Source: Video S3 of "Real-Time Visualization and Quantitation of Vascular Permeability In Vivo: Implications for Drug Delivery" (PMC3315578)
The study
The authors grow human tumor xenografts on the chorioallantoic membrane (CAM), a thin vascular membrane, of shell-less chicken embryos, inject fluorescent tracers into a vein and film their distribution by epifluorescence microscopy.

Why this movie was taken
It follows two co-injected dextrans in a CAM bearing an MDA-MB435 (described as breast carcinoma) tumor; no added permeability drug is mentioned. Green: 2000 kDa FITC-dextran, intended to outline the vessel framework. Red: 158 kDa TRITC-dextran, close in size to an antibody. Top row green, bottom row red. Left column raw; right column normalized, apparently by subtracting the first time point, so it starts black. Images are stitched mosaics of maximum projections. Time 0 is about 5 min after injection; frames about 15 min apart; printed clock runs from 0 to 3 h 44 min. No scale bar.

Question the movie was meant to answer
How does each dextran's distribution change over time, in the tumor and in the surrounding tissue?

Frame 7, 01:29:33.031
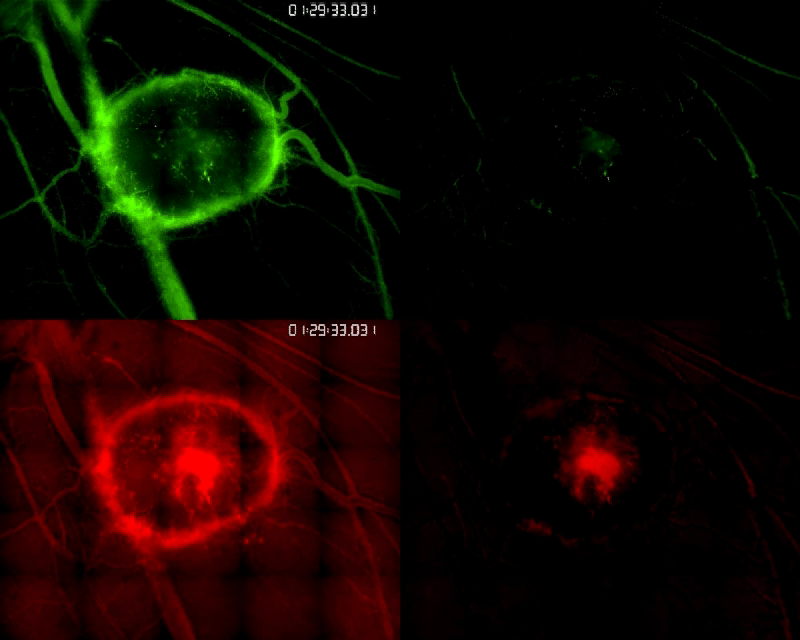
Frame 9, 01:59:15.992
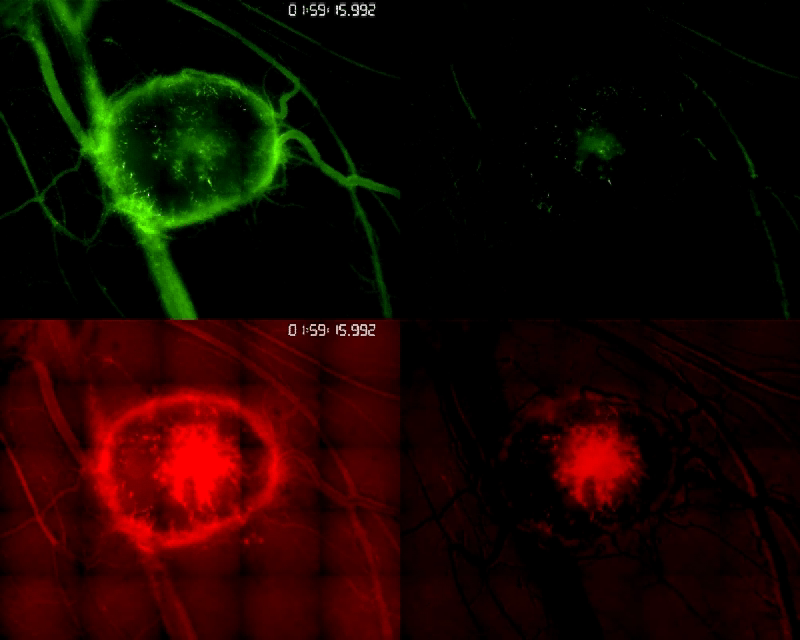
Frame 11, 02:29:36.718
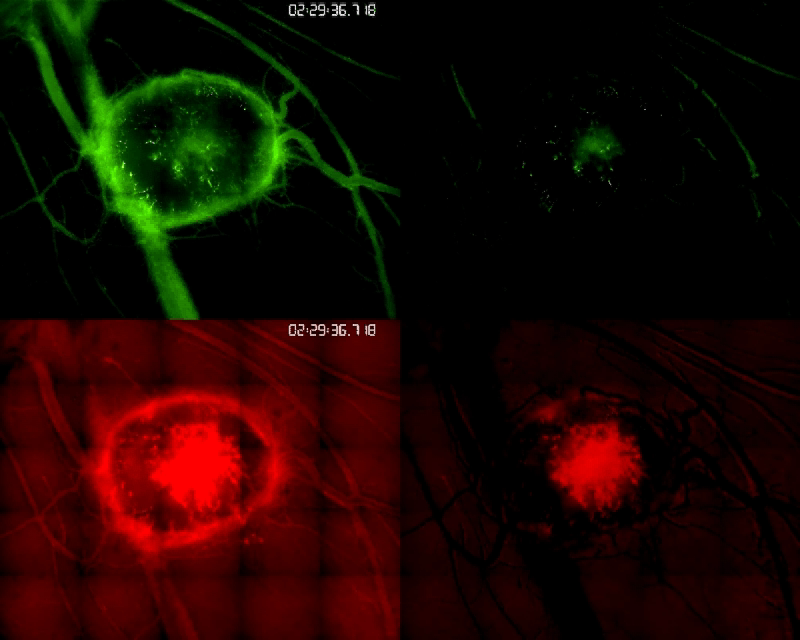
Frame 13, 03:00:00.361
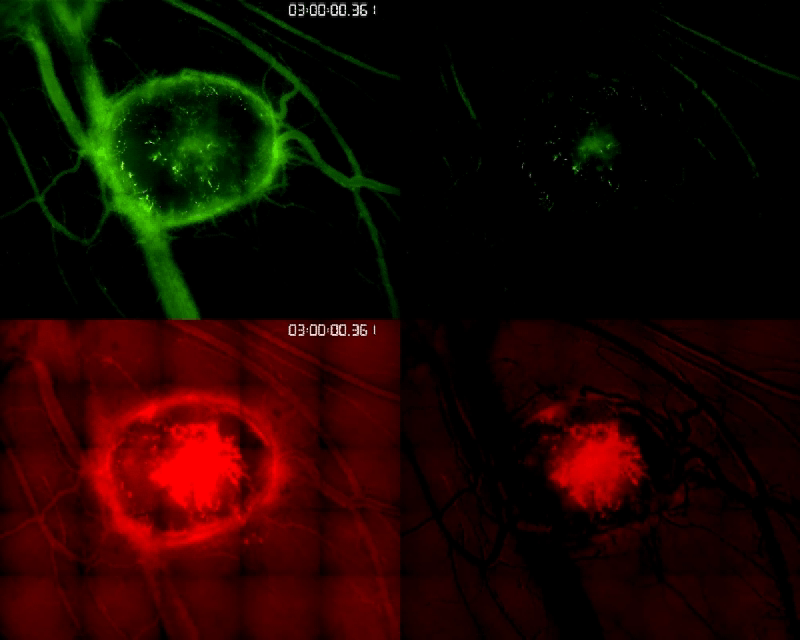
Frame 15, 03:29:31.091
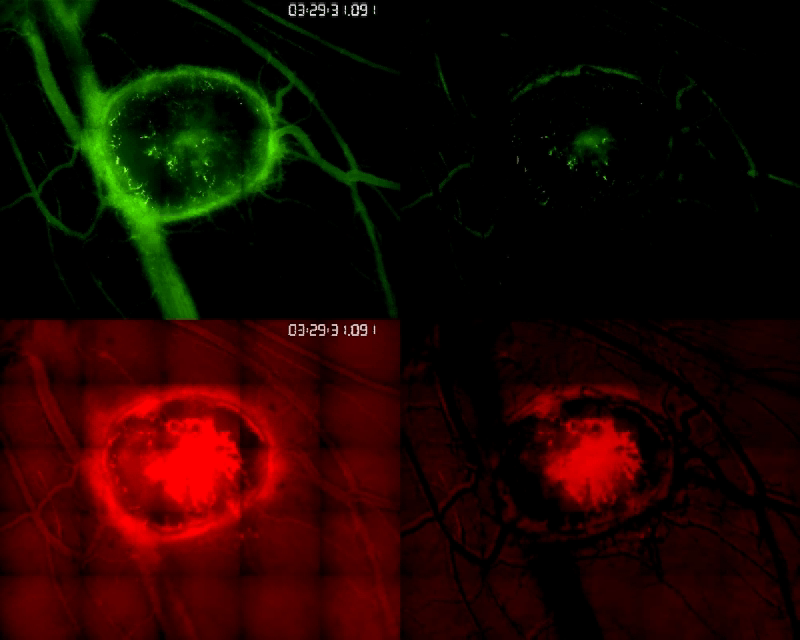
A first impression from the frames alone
Small, partly elongated bodies take up both dextrans together, mostly on the flank-vessel side. Frames: 2000 kDa specks multiply from about 1:15 to 2:00 and then persist. From about 1:15 the 158 kDa close-up shows a dotted row of spots in the same half of the tumor. The specks are far fewer on the side of the converging tortuous branches. Inference: both sizes become visible there at about the same time, unlike the central haze, so the specks need not be size-filtered leaks. Candidates are macrophages or heterophils taking up dextran, sluggish or dead-end vessel segments that fill late, or microhemorrhages. Phagocytes are known to take up dextrans. The lopsided placement has no explanation in the background.

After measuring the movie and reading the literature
Fixed tumor spots collect both blood tracers
In one tumor grown on a chick membrane, small spots that mostly stay in place appear about one to two hours after injection and contain both a medium and a very large sugar tracer, often at least as bright on screen as a large nearby vein, which hints at local trapping or uptake, though what the spots are was not tested.

First, what could not be tested: no cell or vessel stain, no depth information and no scale bar in the movie, so the cause of the specks is open. The claim covers one tumor.

Seen. Small green bodies appear in the tumor interior from about 1:15, multiply to about 2:00 and largely persist. Of the 23 brightest sites at frame 12, none was at half-brightness in the first five frames and 20 were in at least four of the last eight. Outside the saturated red patch, 71-79% of specks in frames 6-13 coincide with a red peak, against 21-28% by displacement. Only 11 of the 23 sites are readable in red at frame 12; all 11 show red at some time. Conversely, only 39-51% of red spots have clear green. Red reaches half-height first in 8 of 11 sites and ties in 3, so 'together' should read 'red first or together', and size filtering is not excluded. The lopsided placement is moderate and depends on threshold: 26/10 at frame 9 but 14/9 at frame 16.

Inferred. At frame 12 the peak pixel of 25 of 28 specks is brighter than the large vein, which favours retention over plain filling with circulating plasma. Against this, only 13 of 28 exceed it by local mean, and 17 of 23 sites stop rising after frame 13. Stagnant vessel segments holding earlier plasma therefore remain a serious rival, helped by slightly raised green contrast at future sites at time zero. I give retention by cells or tiny perivascular leaks about 55%. A tile-wide refocus is unlikely because onsets are staggered within tiles.

Repeats. The HEp3 movie lacks intratumoral specks, and its dots along one vessel do not gain contrast; I withdraw them as support. The no-tumor movie shows no accumulation.

Source and literature. Figure 3A(ii) prints this tumor with the specks visible and uncommented, labelled HEp3 rather than MDA-MB435; the text read concerns regional leak. The nearest opened paper describes perivascular microleakages and particle clusters in mouse tumors; others show perivascular host-cell uptake at 1-3 h and chick macrophage uptake of injected liposomes. What is left as new is late, co-located two-size dextran spots in one CAM tumor.

Verdict: observation confirmed, with the side bias and simultaneity weaker than stated; interpretation partly supported. Modest interest, mainly as a caution about 2000 kDa dextran as a vessel outline.

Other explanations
1. Sluggish or dead-end vessels filling late, or trapping early, richer plasma: about 25%. For: elongated forms; green contrast at t=0 is higher at future specks (9.2 v 5.1, p=0.007); 17 of 23 plateau or fall after frame 13; half the specks do not exceed the vein by mean. Against: 25 of 28 peak pixels exceed it at frame 12.
2. Microhemorrhage: about 12%. For: both sizes, some sudden onsets. Against: red leads in 8 of 11; a rupture should release both together.
3. Focus or clearing haze as the whole cause: about 5%. For: left-half haze falls from 100 to 34 by frame 5. Against: largest steps are staggered within a mosaic tile (frames 8-12 in 10 sites of one tile, 6-13 in 9 of another), which one refocus would not give; specks survive the frame-14 shift.
4. Dye aggregates lodged in capillaries: about 3%; not excluded, weakened by red leading.
5. GFP tumor cells (lines express GFP): unlikely; should be green at t=0 and not red. Figure 4 shows such tumors as solid green.
6. Bleed-through or compression crosstalk: unlikely; red/green ratio runs from 0.02-0.15 to 0.62 at frame 9, and red often leads. But green and red contrast do correlate (Spearman 0.58).

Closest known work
Nearest: PMC10674452 (passages opened): liposomes and PLGA particles in mouse 4T1 tumors form perivascular microleakages or wall clusters, some in pericytes, some neutrophil-associated. Same: discrete vessel-associated deposits. Differs: particles, mouse, cell labels; two co-injected particle types used different sites there, whereas two dextrans share sites here.
PMC4711745 (passages opened): nanoparticles move to perivascular host cells at 1-3 h; macrophages take most per cell; foci about 7 um. Same timing; differs in mouse, particles, cell-sized foci.
PMC7822194 (passages opened): about 90% of cells taking up injected DiI liposomes in ex ovo chick embryos were KUL01-positive macrophages. No tumor dextran time-lapse in the passages read.
PMC10887035, PMC8426228, PMC4368817: search openings only, not opened.
Left as new: co-located, late-appearing two-size dextran spots in one CAM tumor. Ten keyword searches found no such description.

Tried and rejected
Specks keep brightening to the end: rejected, 6 of 23 rise after frame 13. S2 vessel dots as an accumulating relative: withdrawn; green contrast is flat, raw values repeat exactly (compression), and red contrast of 5-6 is above noise (1.7), so 'green only' is also not shown. The automatic S2 red test (13.7 v 5.0) was driven by two wound-edge peaks. Radial orientation: none. Migrating cells: most are fixed; 15-min frames cannot separate small moves from flicker. Intratumoral repeat in S2: none above 0.3 of local mean. Lopsidedness: threshold-dependent, with vignetted tiles and a large saturated patch. Tile-wide refocus: not supported, onset staggered.

